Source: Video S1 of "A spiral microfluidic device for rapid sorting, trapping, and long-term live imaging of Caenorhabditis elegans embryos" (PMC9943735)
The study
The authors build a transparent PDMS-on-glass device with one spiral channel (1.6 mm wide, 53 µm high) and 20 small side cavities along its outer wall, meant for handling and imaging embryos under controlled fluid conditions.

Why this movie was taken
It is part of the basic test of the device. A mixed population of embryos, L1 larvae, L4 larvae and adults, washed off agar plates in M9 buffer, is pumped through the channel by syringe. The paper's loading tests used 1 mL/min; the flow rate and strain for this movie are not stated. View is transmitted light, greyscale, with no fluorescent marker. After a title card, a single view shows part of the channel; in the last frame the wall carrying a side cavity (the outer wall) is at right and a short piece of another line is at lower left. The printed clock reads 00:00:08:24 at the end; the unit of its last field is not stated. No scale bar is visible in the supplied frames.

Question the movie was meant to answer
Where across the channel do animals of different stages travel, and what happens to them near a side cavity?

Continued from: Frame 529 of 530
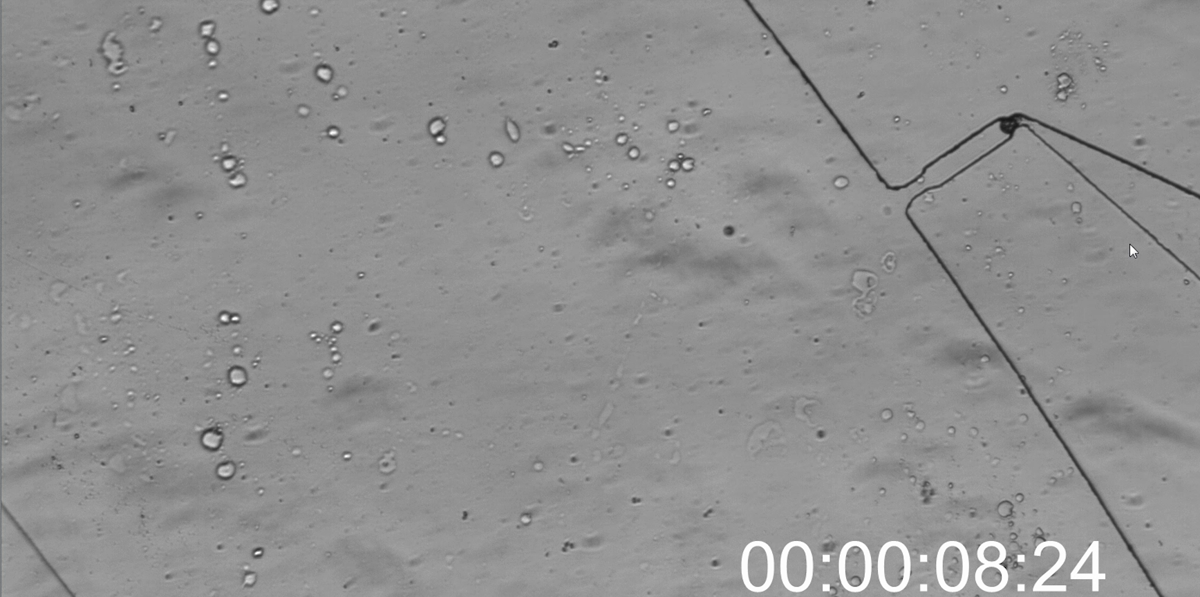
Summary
M9 carries the animals along the channel, and its flow is not steady. An L4 enters at 0:18 on the clock (seconds:twenty-fifths), changes shape within a few hundredths of a second while moving at up to about 4–5 mm/s, and is gone by 1:04. The stream then turns back: suspended specks slow and reverse near 2:01, run upstream until at least 3:10, and move downstream again by 4:01. An adult appears at 4:17, travels head first at about 3 mm/s with its tail swinging to mid-channel, and is gone by 5:08. The first clear embryo appears at 5:23. Having no means of propulsion, it drifts and tumbles at about 2 mm/s, veering outward more strongly near the mouth. The next image after 6:03 shows it lodged in the cavity's neck; the clock repeats there, so the entry was probably cut. It stays to 8:24, about 2.8 s, while specks and a nearly transparent, worm-shaped body stream past. Fluid draining through the cavity probably drew it in, and its stiff shell probably wedged against the pinched walls. Speeds assume a 1.6 mm wide channel and a real-time clock, which slips by a count or two at each pause. The paused images are not animal behaviour.

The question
The movie answers partly. The L4 (frames 221–255) and adult (344–385) travelled mainly through the inner half, though the tails reached about 40% and 50% of the way across, so neither kept a fixed lane. The embryo travelled about 88% of the way across and then moved further outward (401–433). Capture is clear: it is in the neck from frame 434 and still there at 529, with flow past it shown from 503, but the entry itself is not seen. No worm came near the cavity, so exclusion of worms was not tested. With one identified animal per stage, no L1 recognised, entry positions unknown and a flow reversal between animals, stage-dependent sorting is suggested but not established. A mid-channel speck also drifted outward, so the embryo's early outward drift may not be specific to embryos.

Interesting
1. The adult's main bend moved tailward by about 0.3 mm between 4:22 and 5:01, and its tail swing reversed by 5:05. It may be swimming while being carried, which would make its path partly behavioural. Confidence is moderate, since drag could imitate this. Compare live worms with levamisole-paralysed or heat-killed ones at high frame rate.

2. The lodged embryo looks round and about 30 µm across, so it is probably standing partly on end. Its anterior–posterior axis would then point toward the viewer, complicating the reading of early divisions. Confidence is moderate. Image z-stacks of embryos with labelled membranes and nuclei, and score orientation across many cavities.

3. The nearly transparent body at 8:08–8:18 is about 0.5 mm long and hardly changes shape. It may be a shed cuticle or carcass, which would travel along the inner side without any muscle activity and show where a limp, worm-shaped body goes. Confidence is low, because a pale, still larva could look similar. Add cuticles collected from moulting larvae to the channel, stain them with a cuticle dye, and compare their paths with those of living larvae of the same length.

